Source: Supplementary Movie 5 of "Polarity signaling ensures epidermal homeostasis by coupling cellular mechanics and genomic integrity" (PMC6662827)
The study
The authors culture primary keratinocytes from the skin of newborn mice, with or without the Par3 gene, and use live imaging, mechanical measurements and drugs to ask what Par3 does in these cells, including during cell division.

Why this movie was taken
It is one of a set of six comparing control and Par3-knockout cells under DMSO, Calyculin A or CN03. Here the cells are control (Par3 present) and treated with CN03, a peptide that activates Rho; the methods give 0.5 µg/ml, added 1 h before imaging, after 24 h in high calcium to induce cell-cell contacts. All cells express H2B-GFP, a fluorescent histone that labels chromatin, shown in gray. Cell outlines are not labelled. Single panel, widefield microscope, 20x objective. One frame every 10 min, 60 frames, clock printed from 0 to 590 min. Scale bar 50 µm.

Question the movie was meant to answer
How do control keratinocytes divide when Rho is activated, and does the chromatin in each division separate normally or abnormally?

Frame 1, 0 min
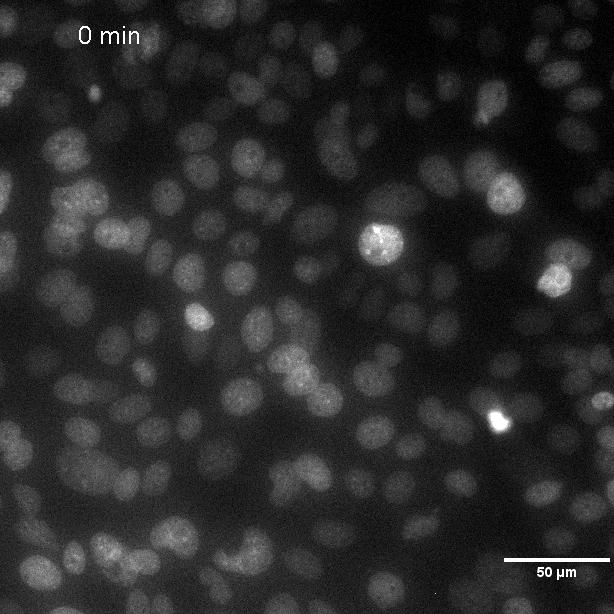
These are primary mouse keratinocytes, 24 h after high calcium prompted them to join through cadherin-based junctions into a sheet. H2B-GFP shows only their chromatin, so cell borders, actomyosin and spindles must be inferred. Normally, a keratinocyte entering mitosis condenses its chromosomes and rounds up as Rho, acting through ROCK and myosin II, stiffens the cortex. It aligns the chromosomes on a plate and pulls sister chromatids apart, and a Rho-driven ring then divides the cell. CN03 locks Rho in its active state, so contractility should be raised throughout. The experiment asks whether cells that still have Par3 can separate their chromatin cleanly under that load.

About an hour into treatment, most cells are in interphase, with smooth oval nuclei and diffuse chromatin. Overlapping nuclei at different focus suggest cells piling up, probably through calcium-induced stratification, and a few very large nuclei may be polyploid or differentiating. Differences in nuclear brightness probably reflect reporter level as well as compaction. One bright round nucleus carries dense foci, which could be mouse chromocentres or early condensation. A few small, intensely bright bodies may be dying cells' pyknotic chromatin or mitotic chromosomes; a single frame cannot decide. I see no clear metaphase plate or separating anaphase pair yet.

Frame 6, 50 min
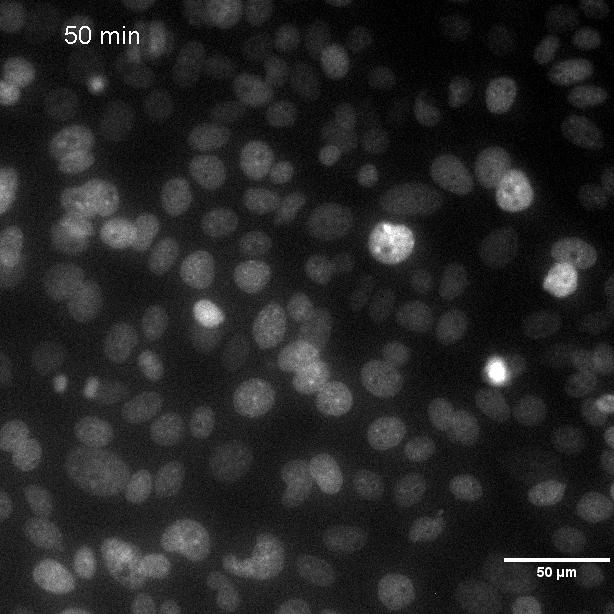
Two cells complete chromosome segregation under CN03, so raised Rho activity has not blocked spindle assembly or anaphase here. In the upper-centre cell, condensed chromosomes appear as scattered clumps at 10 min, align on a compact plate at 20 and form two separate sets by 30. A second cell near the left edge follows about 10 min behind: its chromatin condenses, forms a ragged plate at 30 and splits by 40. Such quick progress from plate to anaphase suggests that kinetochores attached promptly and the spindle checkpoint was satisfied. Neither pair shows a visible chromatin bridge or laggard, though 10 min sampling could miss brief ones. By 50 min the first daughters have rounder, dimmer nuclei as chromatin decondenses, while the second pair remains compact. Cytokinesis cannot be judged without cell outlines.

The bright nucleus with dense foci stays unchanged, favouring chromocentres over early condensation. The brightest compact body travels roughly 20 µm without aligning or splitting, so it is probably a dying or loosely attached cell.

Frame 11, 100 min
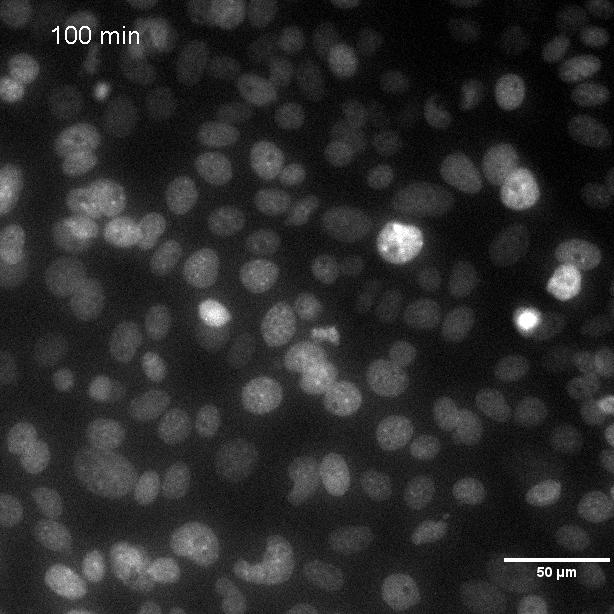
A third cell, next to the central cluster of nuclei, now enters mitosis and gathers its chromosomes within about 20 min. Its nucleus stays dim and broad through 70 min and turns grainy at 80 as chromatin condenses. By 90 it has resolved into scattered chromosome clumps, indicating that the nuclear envelope has probably broken down. At 100 they form a short, ragged bar, so spindle microtubules have probably captured most kinetochores and are drawing the chromosomes to the equator. The flared ends suggest alignment is unfinished, and anaphase has not begun. A much dimmer cell near the upper left keeps pace, condensing at 90 and forming its own bar at 100. Congression thus still proceeds promptly under CN03 in both.

Both earlier daughter pairs have enlarged and dimmed into smooth, single nuclei, consistent with nuclear envelope reassembly and chromatin decondensation. No micronuclei or connecting chromatin are visible beside them, which strengthens the case for clean segregation, although one left-edge daughter overlaps another nucleus.

The brightest body moves roughly another 25 µm and becomes rounder without dividing, which favours pyknosis in a loosely attached cell over mitosis.

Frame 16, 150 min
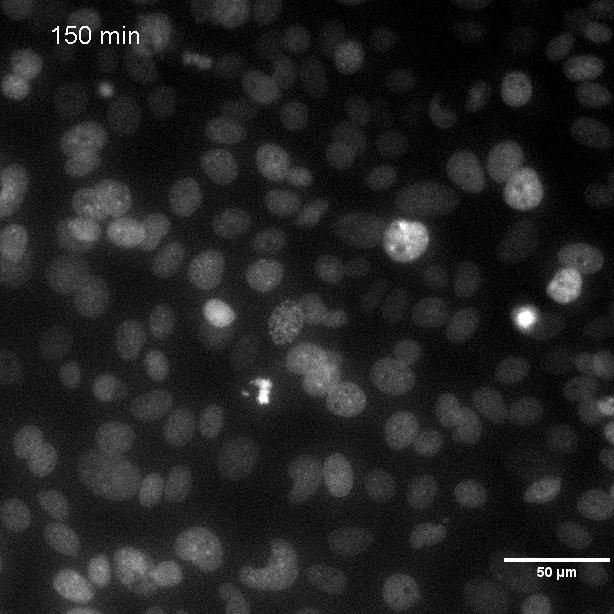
The third cell now finishes segregating its chromosomes, so CN03 has not stopped its anaphase either. Its plate tightens at 110 min and by 120 the sister sets lie almost 20 µm apart, with no visible bridge or laggard. The upper daughter's chromatin then spreads and dims, consistent with decondensation, while the lower one becomes hard to follow over the clustered nuclei. A dim cell near the upper left probably also divides, as one bar becomes two parallel bars between 110 and 120.

More cells enter mitosis. A large nucleus beside the cluster resolves into condensed threads at 140, and by 150 its chromosomes are a dense, irregular mass with small pieces lying off to one side. This is probably prometaphase, with kinetochores on the outlying chromosomes not yet properly attached; whether they congress will show if this division is abnormal. Its neighbour turns granular at 150, suggesting prophase, and an upper-left cell has formed a ragged plate.

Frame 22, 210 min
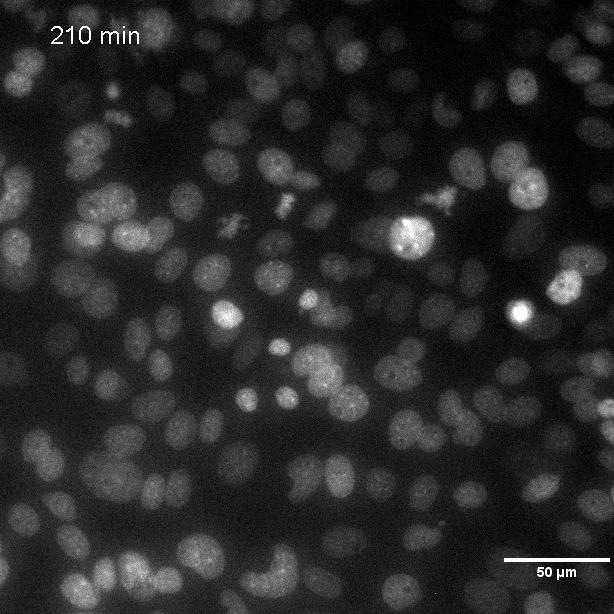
Control cells keep correcting chromosome alignment and segregating cleanly under CN03. In the cell beside the cluster, the outlying chromosomes join a tight plate by 160 min and the sister sets are apart at 170. This favours ordinary late congression over abnormal division, with kinetochores probably capturing microtubules before the checkpoint released anaphase. Its neighbour was indeed in prophase: it shows scattered clumps at 160, a plate with a small outlier at 170, and separated sets by 190. The upper-left plate splits by 160. I see no persistent bridge, laggard or micronucleus, and the two brighter daughter pairs round up and dim as chromatin decondenses.

About six more cells enter mitosis between 180 and 210. Two, one at the upper left and one left of the bright nucleus, already hold plates at 210. Another at the upper left has been condensed since about 190 without a clear plate, slower than the rest. Most telling, a very large, dim nucleus beside the bright one breaks into clumps at 200, so this cell at least is not terminally differentiated. At 210 its chromosomes form a branched mass, which could be unfinished congression or, if it is polyploid, a multipolar spindle; anaphase should tell.

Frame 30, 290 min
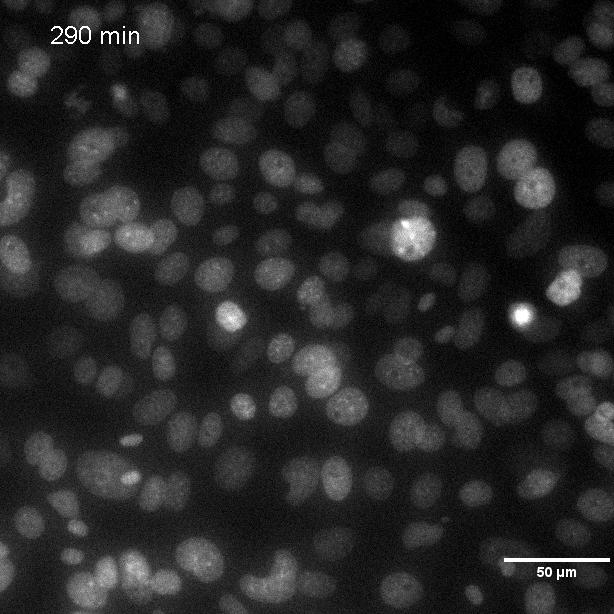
The very large cell beside the bright nucleus now divides abnormally, into three. Its chromosomes form a three-armed plate at 220 min, three sets are already apart at 230, roughly 15–25 µm from one another, and by 240 they round into three nuclei. This supports a tripolar spindle over late congression, and shows that not every control cell segregates cleanly. The cell was probably polyploid with extra centrosomes, perhaps after an earlier failed cytokinesis. Its nucleus was large before mitosis, so CN03 need not have caused that, but active RhoA might still favour the three-way split: in tetraploid mouse fibroblasts, constitutively active RhoA raised multipolar mitosis from 15% to 35% [PMC3208627]. The sets look unequal, so chromosome shares probably differ.

The other cells make two sets. An upper-left cell and one left of the very large cell split by 220. A second cell to the left gathers its outlying chromosomes and splits by 240, as does a dim cell in the top corner and, less clearly, the slow upper-left cell, which reaches a plate only at about 230. A dim cell below the bright nucleus forms a plate at 250–260 and splits by 280. Three cells lower in the sheet also show separated sets by 280; one had an irregular, branched mass but resolves into two. I see no lasting bridge. A new prometaphase appears at the upper left by 290.

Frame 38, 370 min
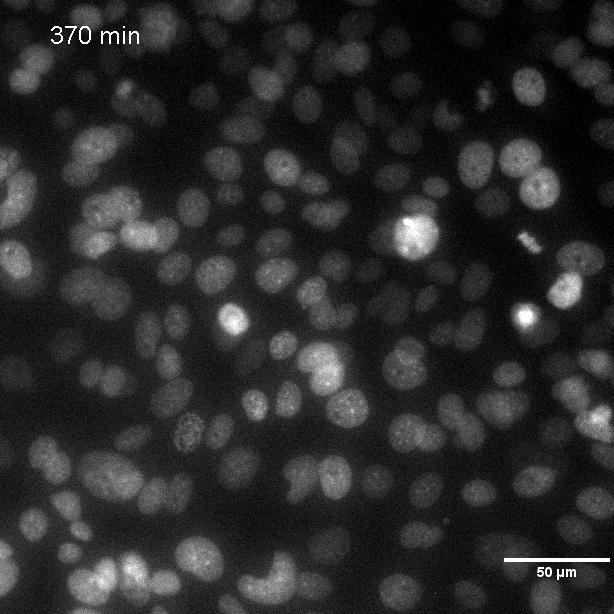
Control cells under CN03 continue to form bipolar plates and separate chromatin. The upper-left prometaphase cell aligns its chromosomes by 300 min and has two sets well apart by 320. These then expand and fade into single nuclei, with no visible bridge or laggard. The compact daughters left from earlier divisions also enlarge and dim, indicating mitotic exit.

A large, elongated nucleus to the right of the bright one now enters mitosis. Its chromosomes form an open ring at 330, probably lying around the forming spindle in early prometaphase; by 340 most are gathering inward with a few trailing, and by 360 they form one straight plate. A large nucleus therefore does not guarantee the multipolar division seen earlier. The plate is still unsplit at 370, so segregation cannot yet be judged. A cell at the lower left turns granular, probably prophase.

A small, dim nucleus near the upper right behaves differently. From about 340 its chromatin brightens in uneven patches and draws in slowly, without first resolving into threads or a plate. This gradual collapse of an already small nucleus looks more like early pyknosis in a dying cell than mitosis, though chromatin alone cannot prove it.

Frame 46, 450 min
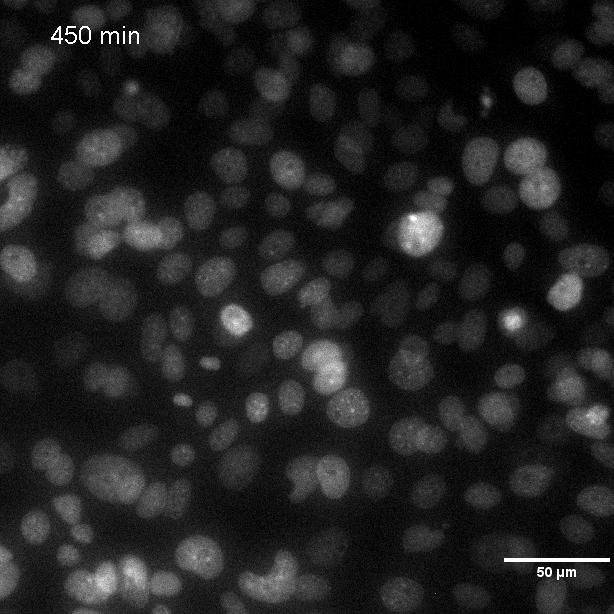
Three more control cells segregate chromatin in two clean sets under CN03, so bipolar spindles still complete anaphase seven hours on. The straight plate right of the bright nucleus has split by 380 min, its sister sets already about 23 µm apart, and by 400 they are small, dim nuclei. That large cell therefore divided normally. The granular lower-left cell was indeed in prophase: its chromosomes clump at 380, form a plate at 390–400 and separate by 410. Its neighbour turns granular at 400, forms a branched clump at 410, aligns by 420 and splits by 440. The branched clump thus resolves into an ordinary plate rather than a multipolar division. This last pair moves from roughly 12 to 22 µm apart by 450, probably through spindle elongation and daughter-cell separation, and remains condensed without a visible bridge or laggard.

The small upper-right nucleus never aligns or splits. Its chromatin instead shrinks into a bright core, about half its earlier area by 410, with dimmer fragments beside it. That supports pyknosis and nuclear fragmentation in a dying cell, rather than a mitotic arrest.

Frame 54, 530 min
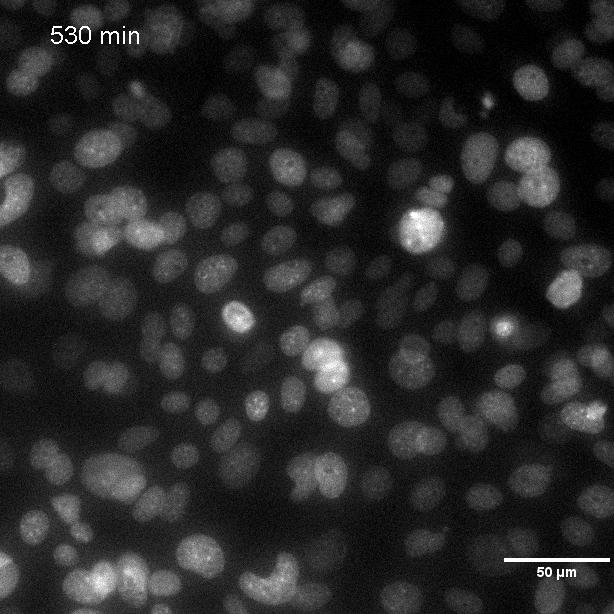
The last dividing pair now leaves mitosis, completing another bipolar division of a control cell under CN03. Its two compact chromatin masses, left of the central cluster, fade and swell by about 480 min into single oval interphase nuclei, probably as Cdk1 activity falls, chromatin decondenses and the envelopes re-form. The daughters lie roughly 27 µm apart at 530, with no visible bridge or micronucleus, so their segregation appears clean.

I see no new plate or anaphase in these 80 minutes. This lull could be chance in a small population, or fewer cycling cells as calcium drives differentiation and crowding. It does not show a mitotic block, since no cells accumulate in prometaphase.

The compact upper-right chromatin stays small, bright and fragmented without aligning or splitting, as expected of a dying cell's pyknotic nucleus. The brightest compact body likewise remains unsplit. The bright nucleus keeps its dense foci, further supporting chromocentres in interphase.

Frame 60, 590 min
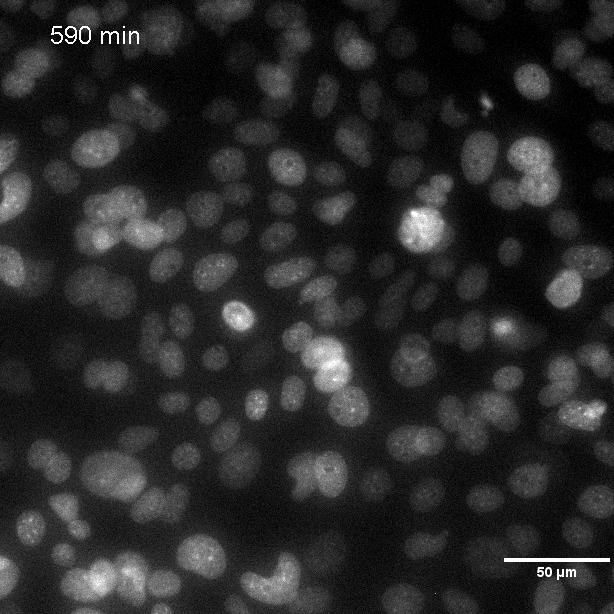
The sheet stays in interphase for this last hour: I see no cell condensing its chromosomes, forming a plate or separating sister sets. The lull since the last anaphase therefore now exceeds two hours. It could be chance, or calcium-driven differentiation and crowding, CN03 or repeated illumination could be slowing entry; this movie cannot separate these. A Rho effect is plausible, because actomyosin tension restrains proliferation in confluent human keratinocytes [PMC5390311]. Nuclei shift only slightly, as expected of cells held in a joined sheet, although a dim nucleus emerges from behind the bright one, consistent with layered cells sliding past each other.

Two of the three nuclei from the three-way division now lie pressed together, their centres about 8 µm apart after roughly 15 µm at anaphase, while the third stays apart. They may share one cell after incomplete cytokinesis, but without cell outlines this is a guess.

The compact upper-right chromatin and the brightest body remain unsplit, and the latter looks softer and dimmer, so neither behaves like a cell progressing through mitosis.

Overall, about twenty control divisions under CN03 gave two sets without a lasting bridge, and one very large cell gave three. Active Rho is thus compatible with mostly normal segregation here, within the limits of 10 min sampling.

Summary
Keratinocytes divide by condensing and aligning their chromosomes on a spindle, pulling the sister sets apart, and then cleaving through a Rho-driven ring. Here H2B-GFP reports only the chromatin, so Rho activity, cortex, spindle and cytokinesis are inferred. The sheet begins mostly in interphase at 0 min. The first cells align and split by 30–40 min. Two more form plates at 100 min and separate by 120. Divisions cluster between 150 and 280 and continue to about 440, usually with 10–20 min from a visible plate to separated sets. Off-plate chromosomes at 150, 170 and 220 min join the plate or resolve before anaphase, as expected if attachment and checkpoint control still work. One upper-left cell is slower, condensed from about 190 and split at 240. One very large cell forms a three-armed plate at 220 and three separate sets by 230. Daughter chromatin decondenses into smooth nuclei, the last pair by about 480. I see no new mitosis from then to 590, and no build-up of prometaphase cells, so the lull is not a mitotic arrest.

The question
The movie answers this partly. Control cells given CN03 mostly divide normally: about twenty divisions give two chromatin sets with no lasting bridge, laggard or new micronucleus that I can see. Clear examples are the plates and splits at 20–40, 100–120, 150–170, 210–220, 300–320, 360–380 and 420–440 min. One division, at 220–230, is abnormal, giving three chromatin sets. The limits are 10 min sampling, widefield overlap, dim nuclei and no cell outlines, so brief bridges and failed cytokinesis could be missed. This field has no readout of Rho activation, and whether CN03 or Par3 changes the error rate needs counts across all the companion movies.

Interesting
First, the cell that divided into three began with a very large nucleus, which suggests polyploidy with extra centrosomes from an earlier failed division. Active RhoA could then have tipped it towards three poles, since it raises multipolar mitosis in tetraploid mouse fibroblasts [PMC3208627]. Two of its three nuclei later drift from about 15 to 8 µm apart and touch, as if sharing one cell. The three-way split is fairly certain, the cause and the shared cell are guesses. Tracking centrosomes, DNA content and cell membranes, with and without CN03, would test them.

Second, mitotic entry stops after about 440 min. Calcium-driven differentiation, crowding, CN03, light exposure or chance could explain this. Actomyosin tension does restrain confluent human keratinocytes [PMC5390311], but the DMSO-treated control field also shows a gap of nearly two hours before dividing again, so chance remains likely. EdU and keratin 10 staining, with untreated and unilluminated controls, would separate these.

Third, some nuclei look abnormal before any filmed division. A bent, C-shaped nucleus low in the sheet keeps its shape from 0 to 590 min, and another carries a small chromatin body, about 2–3 µm wide, at its tip throughout. These could be a deformed or polyploid nucleus and a bleb or micronucleus left by an earlier faulty mitosis; their persistence is clear, their origin is not. Confocal stacks with lamin staining and DNA quantification would decide.

